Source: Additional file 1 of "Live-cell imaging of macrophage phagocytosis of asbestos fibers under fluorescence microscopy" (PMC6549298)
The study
The authors label asbestos fibers with a fluorescent probe built from an asbestos-binding bacterial peptide on dye-carrying streptavidin, add them to cultured RAW 264.7 cells (a mouse macrophage line), and use live imaging to follow how the cells and the fibers behave together, including cell survival and cell division.

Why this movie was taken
It is part of the basic description of macrophages after labeled fibers are added. Single panel: phase contrast (grey) shows the cells, overlaid with fluorescence (red) from the asbestos. The methods give Cy3-labeled fibers at 50 µg/mL, amosite unless otherwise noted. The cells themselves carry no fluorescent marker. Wide-field microscope, 37 °C and 5% CO2, one image every 5 min; the clock at upper left (h:min:sec) runs from 00:00:00 to 03:00:00. Whether clock zero is the exact moment of fiber addition is not stated. Scale bar 10 µm.

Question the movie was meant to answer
How do macrophages and asbestos fibers of different lengths interact over about three hours, and where are the fibers relative to the cells over time?

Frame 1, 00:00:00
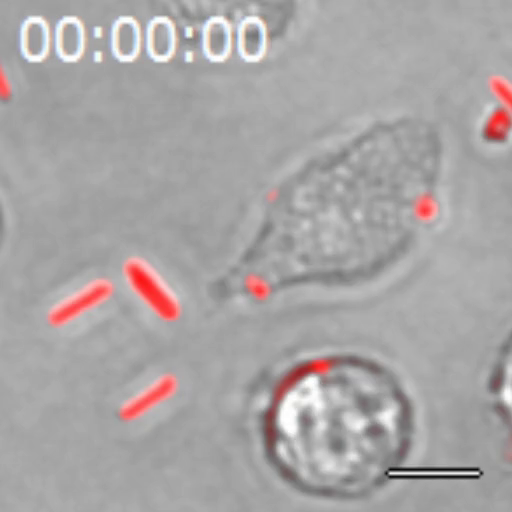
These are RAW 264.7 macrophages, professional phagocytes that crawl on the dish and probe it with actin-driven protrusions. In other work, macrophages recognise mineral particles partly through scavenger receptors. MARCO is implicated in asbestos-induced fibrosis, but its direct binding to asbestos has not been shown (PMC5796913), and these fibers also carry the protein probe. Once bound, a particle is surrounded by membrane and pulled into a phagosome. Short fibers are engulfed readily, whereas long ones stall uptake ("frustrated phagocytosis", seen from about 14 µm with nanowires in cultured THP-1 macrophages, PMC3724483), which is linked to inflammation. Amosite resists digestion, so whatever is taken up should persist. The movie tests how cells handle fibers of different lengths.

At clock zero, the central macrophage is spread and polarized, about 30 µm long, with a broad end and a narrow, tail-like process; its direction of travel cannot be told from one frame. It already has short fibers or fragments at its margin, one by the broad end and one at the base of the process. A single wide-field plane cannot show whether these are attached or internalized. Three rods, about 6–8 µm long, lie free just beyond the process, short enough for this cell to enclose.

The neighbouring cell is round and coarsely textured, with probe signal along its rim. It is possibly dying, with probe stuck to its surface, though a rounded, fiber-bearing cell is also possible.

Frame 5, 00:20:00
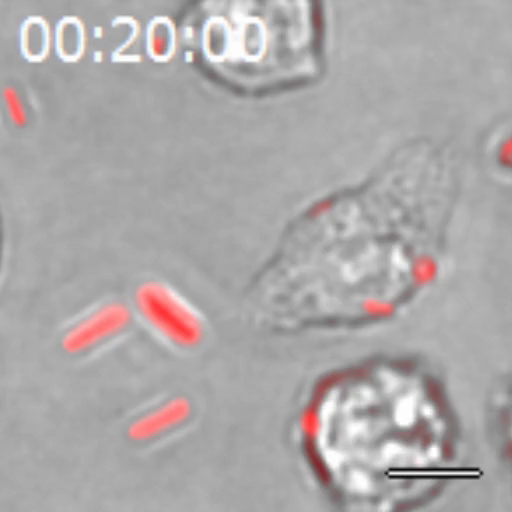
The central macrophage is remodelling its shape and carrying its small fibers with it. Its tail shortens and widens into the body, while a thin lamella spreads from the opposite end by 20 min, probably through actin assembly there and actomyosin contraction behind. The fiber from the tail base apparently travels about 10 µm along the margin, nearing the other particle by 15 min; five-minute sampling makes their identities inferred. This transport indicates firm attachment or enclosure, since surface-bound cargo on flowing cortex would look much like a phagosome here.

The three free rods keep their arrangement, sharing only field drift, so being nearby and short enough has not yet led to capture.

The round neighbour pushes out bright bulges at 5 min, then loses them and keeps changing outline. Reversible protrusion makes my dying-cell suggestion less likely, without excluding stress blebbing. Its faint rim signal may not be probe, because it follows dark phase edges, including the central cell's at 10 min.

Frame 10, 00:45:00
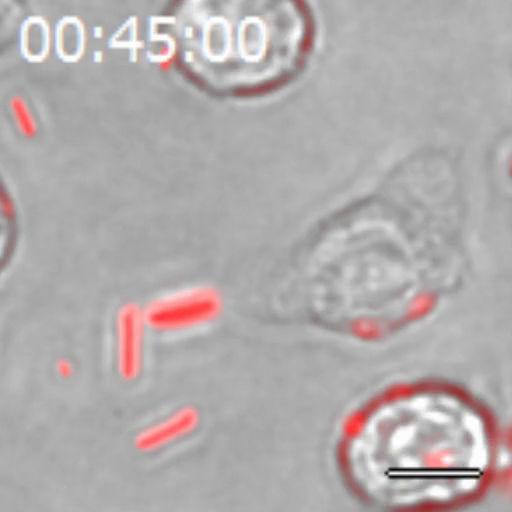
The central macrophage stays in place but keeps probing, and the free rods beside it are now being disturbed. Its narrow end draws back around 30 min, then re-extends as a thin process that comes close to the nearest rod by 40 min. That rod swings to point toward the cell by 35 min, and its partner stands nearly perpendicular to it by 45 min, while the third rod barely turns. Such local rotation argues against drift alone. Thin protrusions, poorly visible in phase, may be tugging the first rod, which could jostle the second; fluid motion remains possible. Neither rod has been drawn in.

The cell's two small fibers meet and separate along its margin, so they remain mobile cargo rather than a fixed cluster.

The round neighbour reaches toward them at 40 min, apparently touching the central cell, then withdraws by 45 min without evident transfer. This reversible reach further weakens my dying-cell suggestion. Signal over its body could be ingested fiber or material lying on top.

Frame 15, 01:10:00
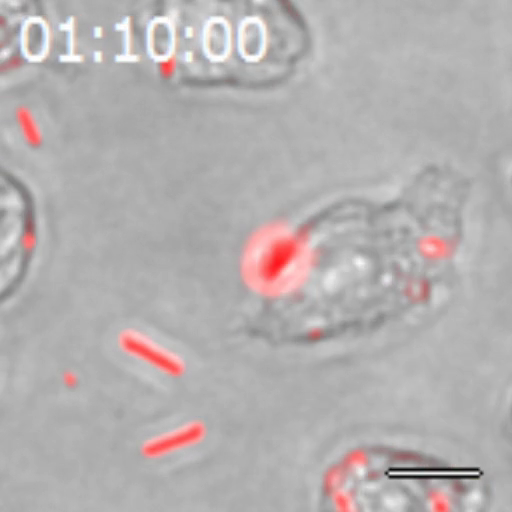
The central macrophage now captures the thickest, nearest rod as it sends a thin process back out. Its process comes close at 50 min and withdraws by 55 min without moving the rod, and the cell rounds at 60 min. As it re-spreads by 65 min, the rod jumps about 6 µm toward it, its near end meeting the margin, while a thin process reaches about 5 µm past that end along the rod's lower side. By 70 min the rod lies on the cell edge. Its neighbour stays behind, so drift cannot explain this. Receptor-bound protrusions pulled by actomyosin could; so could a lamella sliding beneath the rod, as J774.1 macrophages do to lift surface-bound bacteria that retracting filopodia alone cannot move (PMC3791455).

At 70 min the rod looks foreshortened and haloed, as expected if it is tilted upright and partly out of focus, perhaps lifted by a phagocytic cup. Enclosure is not shown. A small probe-bearing speck, outside the cell at 60 min, also appears at its margin from 65 min.

The partner rod keeps turning after separation, so my jostling explanation is insufficient. The upper macrophage borders a small fragment at 55 min, then draws back without moving it.

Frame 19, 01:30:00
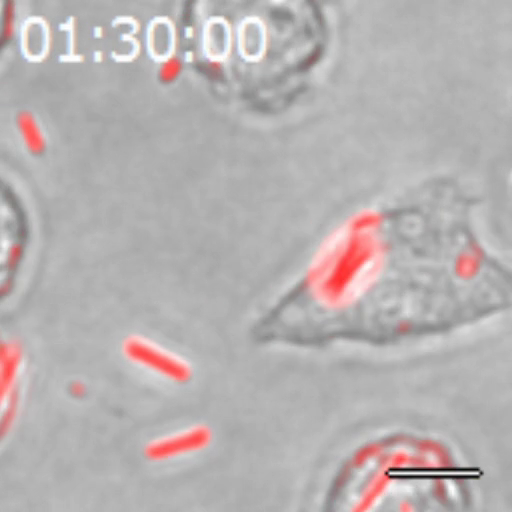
The central macrophage keeps hold of its captured rod and brings it from its leading tip onto the cell body, as expected of a firm, probably receptor-mediated attachment. The rod lies flat and sharper by 80 min, about 8 µm long, supporting the earlier view that it had been tilted. By 90 min it has travelled roughly 7 µm from its starting point, rotating with the margin as the cell rounds, then spreads into a triangle. Blur returns at 85–90 min, so the rod may be riding higher in or on the cell; a closed phagosome is not shown.

One small fiber moves along the upper margin to the rod's end by 90 min, while another stays on the far side. Cortical flow or intracellular transport could do this.

The lower neighbour shows a long, straight fiber across its body from 80 min, stronger evidence of fiber association than its rim signal. The two free rods barely move, so uptake remains contact-limited.

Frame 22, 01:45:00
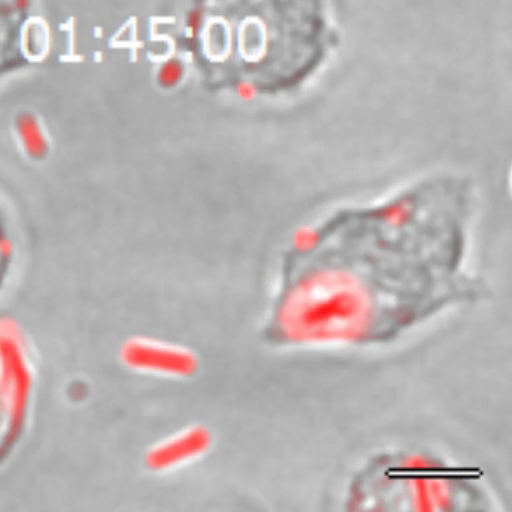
The central macrophage keeps its captured rod through repeated contraction and re-spreading, as expected of firm attachment or enclosure. The cell draws in at 95 min, stretches at 100 min and compacts again by 105 min, and each time the rod moves with its narrow corner. The rod looks shorter and more haloed when the cell is compact, so the cortex probably tips it upward; the broad halo is mostly defocus and should not be read as a phagosome.

The small fiber from the far side crosses over or through the cell body to the upper margin, about 9 µm by 105 min. Cortical flow or a moving phagosome fits.

The lower neighbour extends toward the central cell at 100 min, then withdraws, carrying and reorienting a roughly 10 µm fiber and a shorter one. These fibers are therefore bound or internalized, not merely lying nearby.

Both nearby free rods turn about 13° in the same sense by 105 min with no visible cell contact, while a distant free rod does not turn. Local fluid stirred by the moving cells fits, so rotation alone was weak evidence for my earlier tugging explanation.

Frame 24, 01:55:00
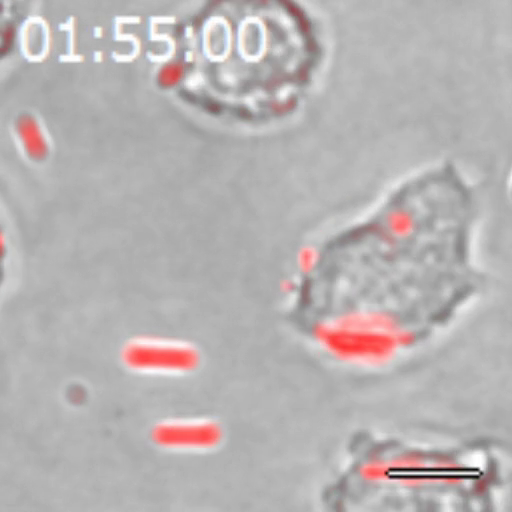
The central macrophage swings its captured rod flat against its lower edge while reshaping its far end, so cargo handling has not stopped its motility. It pushes out a broad, rounded lobe by 110 min, probably by actin-driven spreading, then narrows it to a point by 115 min. The rod, still foreshortened at 110 min, then lies along the margin; its roughly 10 µm blurred length may include another fragment. A rod held at the edge fits surface attachment or incomplete enclosure as well as a peripheral phagosome.

One small fiber moves about 4 µm inward from the upper margin by 110 min, then returns nearly 3 µm toward it by 115 min while still inside the outline. This fits a mobile phagosome or a fiber riding the upper surface.

The lower neighbour turns its long fiber nearly 90° as it reshapes, supporting firm binding or internalization. The upper macrophage again touches the fragment it bordered at 55 min, which has not moved: repeated contact, not yet capture.

The lower free rod turns nearly 40° and shifts about 2 µm, partly toward the central cell, between 110 and 115 min. The other nearby rod and a distant one stay put, so bulk flow is unlikely; an unseen tether or very local stirring is possible.

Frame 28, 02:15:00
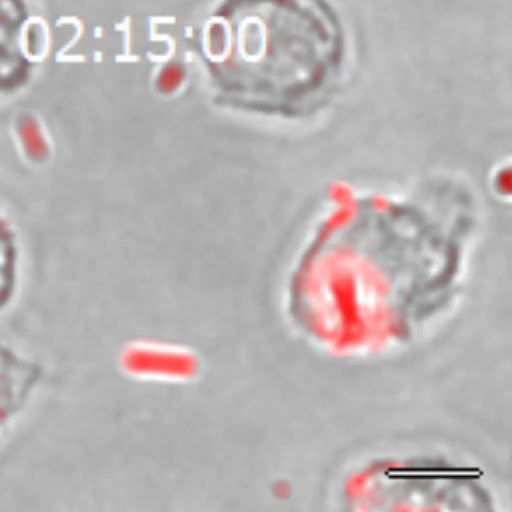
The central macrophage captures a second rod while still holding the first. The lower free rod shifts about 6 µm toward the cell by 120 min, and by 125 min a rod of matching size meets its lower margin. The other free rod stays put, so drift is excluded. Thin protrusions invisible in phase probably reeled it in, although local flow could have helped.

The first rod moves inside the cell's outline by 120 min, then swings almost perpendicular to the edge. As the cell rounds by 135 min, the second rod can no longer be told apart from the first's defocused signal. This fits progressive uptake, but rods on the upper surface would look similar.

The small fiber I read as moving inward is apparently back at the upper margin by 120 min, protruding beyond it, which weakens that sign of uptake.

The upper macrophage withdraws, touches its fragment again and leaves it in place: contact alone does not ensure capture.

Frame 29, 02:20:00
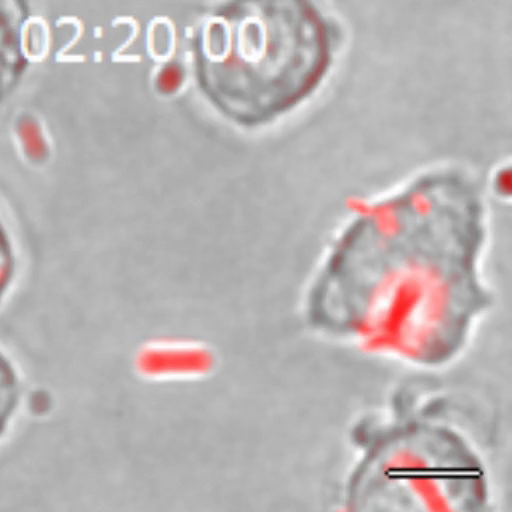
The central macrophage re-spreads from a rounded to an angular shape while keeping its whole load. This is probably actin assembly at the edge after a contractile phase, with bound fibers carried along by the cortex or in phagosomes. The first rod moves about 6 µm with the cell body, tilting the other way but staying inside the outline. A bar about 6 µm long now crosses its base along the lower margin, probably the second rod becoming distinguishable again. Its edge position suggests it is bound or only partly enclosed, and the first rod's blur still cannot show whether its phagosome has closed.

Of the small fibers at the upper margin, one still protrudes outside while another points inward, so uptake is incomplete for at least one.

The last free rod shifts about 1.6 µm toward the cell while two distant fragments stay put. An unseen tether or local flow could do this; it is not capture. A left-hand macrophage, which had pointed a process toward a small free speck at 135 min, when the speck was not visible, now probably has it at its margin, about 4 µm nearer than at 130 min. That is the best sign here that a retracting process can bring particles in, though the pull itself fell between frames. The lower neighbour puts out rounded protrusions toward the central cell and still carries its long fiber.

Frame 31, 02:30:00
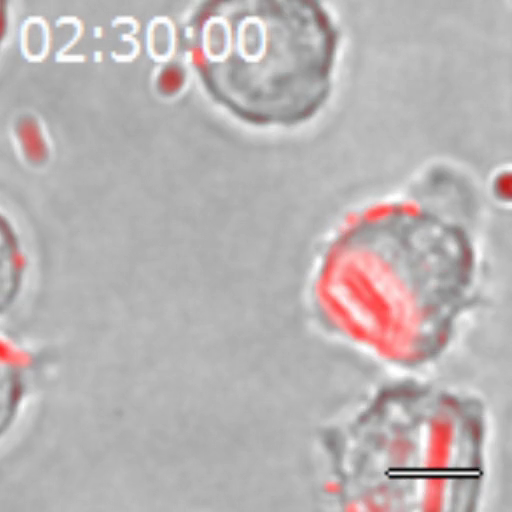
The central macrophage captures the last of the three rods that began free beside it, so its fiber load keeps growing without any visible block to further binding. By 145 min the rod has travelled about 14 µm in five minutes and turned to lie flat against the cell's margin, while two distant free fragments stay put. The cell's main edge barely advances, so the rod came to the cell. This favours the unseen tether suggested earlier, probably a thin actin-based protrusion that retracted between frames, though local flow is not excluded.

By 150 min the cell rounds, leaving a pale lobe behind, and two bars lie parallel within its edge: probably the new rod outside and the first rod inside. The second is not separately resolved. Cortical contraction may be gathering the rods; enclosure remains unproven.

The lower neighbour spreads and swings its long fiber nearly upright. The left-hand macrophage spreads over the place where its speck lay at the margin, and the speck is no longer visible from 145 min, so it was probably picked up. A larger fiber projects from that cell's edge at 150 min.

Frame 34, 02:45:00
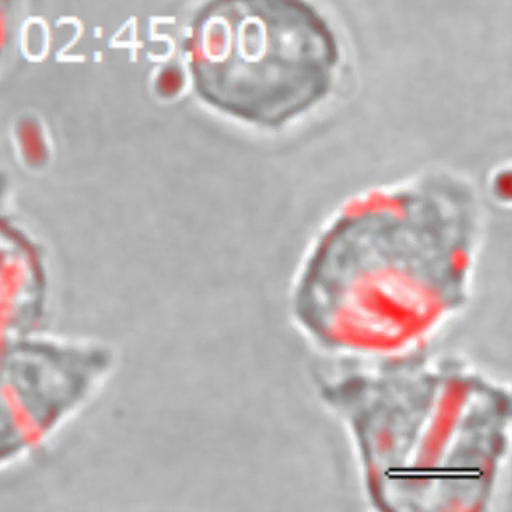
The central macrophage keeps all three captured rods while repeatedly rearranging them, so capture is lasting even where enclosure is incomplete. By 160 min three bars are separately visible, supporting the earlier inference that the second rod had stayed on the cell. One is sharp and projects past the margin, so it is bound but not fully enclosed; the haloed bar lies well inside the outline. By 165 min the cell spreads beyond the projecting rod's former edge and the bars crowd together again. Actin-driven spreading may be covering that rod, with cortical flow turning the others, but it could still lie above or below the cell.

The lower neighbour pushes a rounded protrusion about 6 µm wide against this load at 155 min, withdraws by 160 min, then re-extends a broad front. No rod is transferred, and it keeps its own long fiber.

At the left, another macrophage carries a rod across its body while extending a pointed process. The fragment beside the upper macrophage still stays put, so proximity alone does not ensure capture.

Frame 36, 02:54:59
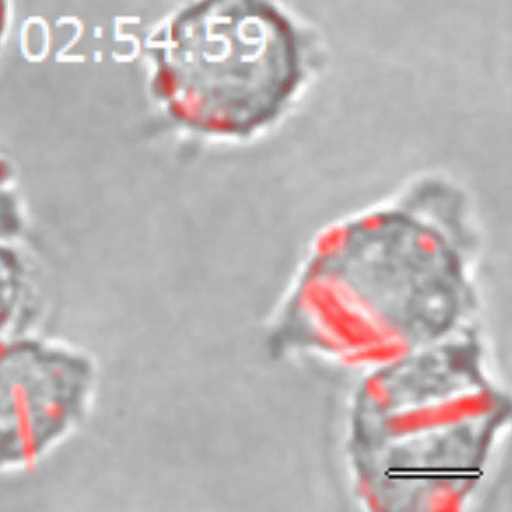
The upper macrophage again makes close contact with the fragment beside it, this time by moving its whole body rather than reeling the fragment in. It shifts about 3–4 µm toward the fragment between 170 and 175 min, while the fragment barely moves and ends against the cell margin. More probe also appears along its lower edge. A free rod farther out, stationary at 170 min, is gone by 175 min; this cell may have pulled it in with a thin process, but a left-hand macrophage or loss from the focal plane could also explain it.

The central macrophage keeps its bundle through rounding and re-spreading. The bars turn upright by 170 min, then swing along the opposite diagonal by 175 min, while one stays at the lower edge, so complete enclosure remains unproven. The lower neighbour rounds, then spreads back against it, turning its roughly 11 µm fiber nearly crosswise without evident transfer.

The left macrophage's rod still projects past its edge, suggesting incomplete enclosure there too, though the cell remains motile.

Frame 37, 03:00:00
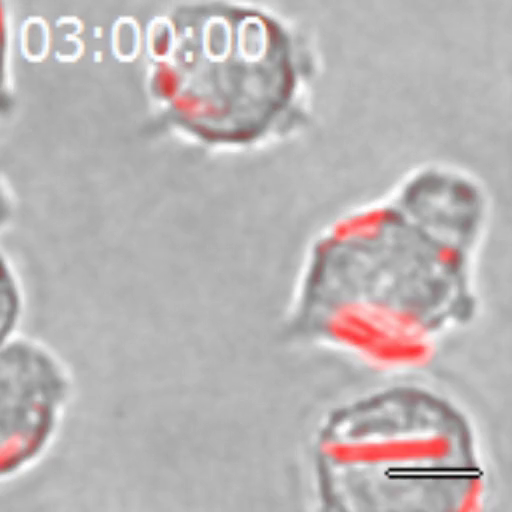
The macrophages end the three hours still motile and carrying their fibers, but uptake is not demonstrably complete. The central cell's rod bundle turns toward horizontal and shifts a few micrometres to the lower margin, with one bar at the very edge. This return to the edge weakens my "progressive uptake" reading and fits cargo carried by cortical flow, though a large peripheral phagosome remains possible. Its two upper small fibers come together end to end. The pale lobe opposite the bundle thickens into a rounded bulge about 7 µm wide, probably pushed out by actomyosin contraction.

The lower neighbour pulls away, opening a clear gap without evident transfer, and its long fiber moves with it. That bar now spans most of the cell and looks about 13 µm long, perhaps because it lies flatter or the shorter fiber has joined it.

The upper macrophage keeps contact with its fragment without moving it. The left macrophage retracts, with its rod now apparently along the lower edge. No cell in view has divided or clearly died.

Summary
RAW 264.7 macrophages probe their surroundings with actin-driven protrusions, bind mineral fibers (in other work, scavenger receptors are likely candidates, but direct MARCO–asbestos binding is unproven, PMC5796913), and carry them with cortical flow or in phagosomes. The central macrophage began spread, with short fragments at its margin and three free rods nearby. It acquired the first rod at 65–70 min, with a thin process extended alongside, probably the second at 120–125 min, and the last by 145 min, when that rod moved about 14 µm in five minutes. Other free rods stayed put during each capture, so cell-driven pulling is likelier than drift. A left-hand macrophage pointed a process toward a speck at 135 min, and the speck was probably at its margin at 140 min, but no pull was caught in progress.

The cell kept the rods through repeated rounding and re-spreading; three bars were separable at 160 min. At 180 min the bundle lay at its lower edge. The lower neighbour carried a clear long fiber from 80 min, while the upper macrophage touched one stationary fragment repeatedly between 45 and 130 min, drew away each time, and regained contact by 175 min. I saw no clear death or division.

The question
The movie answers partly. It clearly shows fibers moving from free to cell-associated: three rods lie outside the central macrophage at 0 min, one is held at 70 min, two remain free at 115 min, and none remains free beside it by 145 min. Fragments of a few micrometres, 6–8 µm rods and a fiber of roughly 11–13 µm all move with cells, with no release evident.

Internalization is not shown: a rod projected past the margin at 160 min, and the bundle was at the edge at 180 min. Few fibers were followed. None clearly exceeded a spread cell's length or the roughly 14 µm at which uptake became clearly incomplete in cultured THP-1 macrophages (PMC3724483), so length dependence and frustrated phagocytosis remain untested.

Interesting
1. The central macrophage appears to haul rods in from a distance. Jumps of about 6–14 µm within five minutes suggest retracting protrusions, at an average of at least 1–3 µm/min. J774.1 macrophages instead lift bound bacteria by sliding a lamellipodium beneath them (PMC3791455), which could contribute to the first capture. Moderate confidence; local flow could also contribute. Image a membrane or F-actin reporter every few seconds, with cytochalasin D and cell-free controls.

2. Separately captured rods gather on one side and lie nearly parallel at 150 min. Cortical flow may sweep them together, or they may share a compartment. Gathering is fairly certain; the mechanism is a guess. Use confocal stacks with a membrane label, an impermeant probe for exposed fiber, and myosin inhibition.

3. Contact does not guarantee capture: the upper macrophage left the same fragment in place after touching it at 45, 55, 115, 120 and 130 min. The fragment may stick to the dish, or receptors may be locally sparse. Repeated failure favours the first, but this is one example. Compare many contacts on adhesive and non-adhesive surfaces, with scavenger-receptor blockade and optical-trap presentation.

